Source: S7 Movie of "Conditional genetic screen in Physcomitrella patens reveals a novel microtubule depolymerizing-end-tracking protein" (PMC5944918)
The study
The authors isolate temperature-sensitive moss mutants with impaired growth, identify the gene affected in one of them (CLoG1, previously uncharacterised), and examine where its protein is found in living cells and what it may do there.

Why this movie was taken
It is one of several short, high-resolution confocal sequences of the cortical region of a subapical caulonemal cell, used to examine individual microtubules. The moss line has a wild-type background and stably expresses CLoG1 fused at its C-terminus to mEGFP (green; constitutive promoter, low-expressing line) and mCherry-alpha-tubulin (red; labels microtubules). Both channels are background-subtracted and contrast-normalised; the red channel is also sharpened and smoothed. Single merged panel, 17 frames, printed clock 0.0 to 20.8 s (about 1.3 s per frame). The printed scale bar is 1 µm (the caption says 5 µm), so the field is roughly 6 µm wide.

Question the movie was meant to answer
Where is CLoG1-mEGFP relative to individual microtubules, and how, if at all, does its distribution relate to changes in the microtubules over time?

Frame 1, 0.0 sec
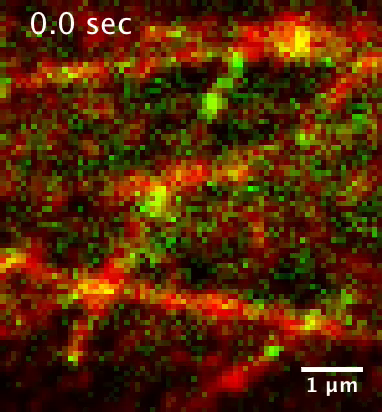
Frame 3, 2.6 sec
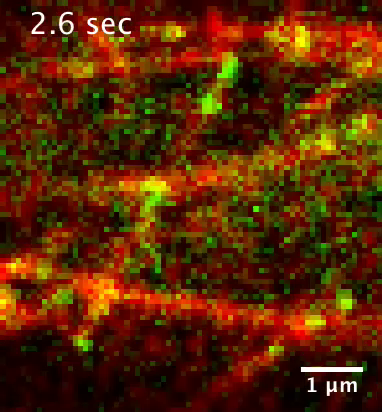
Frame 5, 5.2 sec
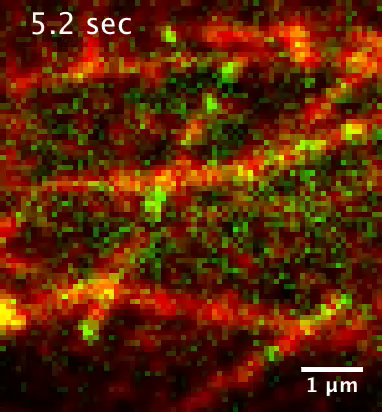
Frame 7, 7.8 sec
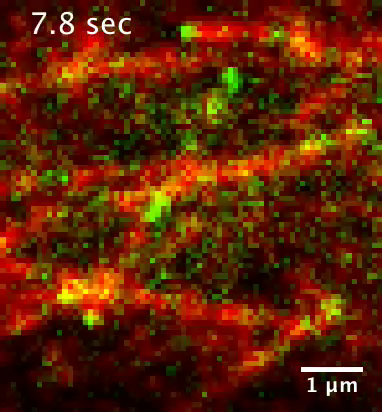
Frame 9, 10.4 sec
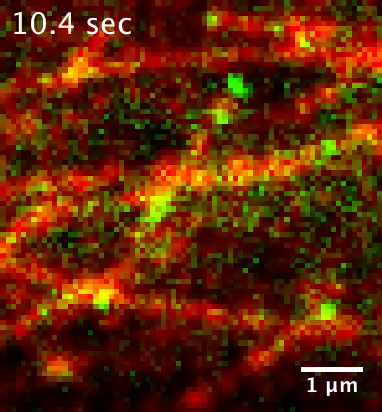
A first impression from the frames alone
CLoG1 sits at both shortening ends of what looks like one microtubule, at different speeds. Seen: the CLoG1-marked lower tip retreats through the lower-left junction to the middle microtubule, while the outer upper CLoG1 spot also moves inward. The span falls from about 5.5 to 1.3 µm. Established: plant plus ends usually shrink much faster than minus ends. Inference: CLoG1 may recognise a disassembling end whatever its polarity, perhaps a conformation or curled protofilaments common to both. Part of the late upper motion is bending, and the single-polymer reading rests on collinearity plus the continuous filament seen around 14.3 s.

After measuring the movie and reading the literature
Moss protein rides both shrinking microtubule ends
In this movie a moss protein called CLoG1 sits on both ends of what is very probably one shrinking microtubule, fast at one end and slow at the other, which is exactly what the authors report, show in a figure, and made this movie to illustrate.

The first reader saw CLoG1 at both shortening ends of what looks like one microtubule, at different speeds. The pixels agree, for this one microtubule. What cannot be tested should come first: polarity is unmarked and end structure is unresolved, so neither plus/minus identity nor a recognition mechanism is shown.

The lower green spot was followed in 16 of 17 frames and the upper in all 17; their separation falls from 5.53 to 1.37 µm, and a kymograph shows two converging green edges. Tubulin on the lower branch fades to background as the lower spot retreats, and tubulin is higher inside than outside the upper spot in 9 of 10 frames from 5 to 14, though not in the first four, where another microtubule interferes.

The reader's caution about bending was right. The middle microtubule moves down and the central patch moves too. Against the inner upper spot, the upper end still shortens at 1.54±0.09 µm/min; against the central patch, 0.94±0.29; the lower end shortens at 7.1±0.3 in frames 1-11. About half of the raw upper motion is carriage.

Weak tubulin in the upper arm, the loss of the lower spot in frame 12 and its later doubling in speed leave room for two collinear microtubules; I put a single one at 0.88. S6 gives a second, clearer two-ended case. S8 and, less cleanly, S9 show CLoG1 missing from the growing end and present once it shrinks.

None of this is new. The caption and text state two-end depolymerisation with CLoG1 at both ends, naming this movie. Fig 8A, right, is this field with the slow and fast ends marked. Fig 7C reports slow and fast classes from 46 ends. The Discussion draws the kinesin-13 parallel, and purified MCAK is known to accumulate on both ends.

One small caution came out. The printed clock gives 1.3 s per frame, but the Fig 8A kymograph bar implies about 0.66 s per frame for both S6 and S7, and Methods give 0.68-1 s. Absolute rates may be up to twofold off, so agreement with the published rates is weak support; the ratio between the ends stands.

The curled-protofilament idea remains an untested hypothesis. The finding is real, narrow in count, and already published in its source; its interest as a discovery is low.

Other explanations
1. Two collinear microtubules meeting near the central patch, one marked end each. For: weak upper-arm tubulin, persistent patch at the crossing, speed change after frame 12. Against: continuous filament in frames 8, 10, 12, 14-15; the lower spot carries on along the same line. About 0.12.
2. The upper spot is only carried by bending or by the moving middle microtubule. For: that microtubule moves at 1.7-2.1 µm/min. Against: outer-inner gap closes from 0.79 to 0.29 µm, assuming the inner spot stays put on the lattice. Explains roughly half of the raw motion, and probably the frame 17 step; about 0.07 as the whole cause.
3. CLoG1 spots slide along a stable microtubule. Against: lower-branch tubulin disappears; S8 shows CLoG1 only after catastrophe. About 0.03.
4. Display or tracking artefact. Against: no repeats or serious saturation, steady neighbours. About 0.02.
5. Mechanism: end-structure recognition versus association with a two-ended depolymerase such as kinesin-13 (authors' suggestion). Cannot be separated here.
Rivals 1 and 2 can overlap, so the figures are not a partition.

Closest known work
PMC5944918 (opened): identical finding on the same microtubule. Left over: only my carriage-corrected slow rate for this microtubule, a detail. PMC10450741 (opened, passages): purified kinesin-13s; MCAK accumulates on both ends of stabilised microtubules, KIF2A tracks slowly depolymerising minus ends, lattice curvature discussed as the cue; same logic, with polarity-marked ends, different protein. PMC7041679 (not opened; title and abstract opening): CLASP2 on curved tips. PMC10980340 (not opened): plant SPR2 tracks minus ends. Six searches found no later CLoG1 paper; the search covers open titles and abstracts only.

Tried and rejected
Global drift by cross-correlation is unstable from frame 12, so internal marks were used. Red contrast in the upper arm alone is too weak to prove one polymer. Tubulin inside versus outside the upper spot: frames 1-4 uninformative, and frames 15-17 discarded because I had no reliable inner mark. A straight kymograph of S4 missed its track; direct tracking replaced it and fails after about frame 36. S6 automatic tracking jumped in 4 of 45 frames. A true speed-up of the fast end after the junction is possible but rests on six hand-started points during bending; not pursued.

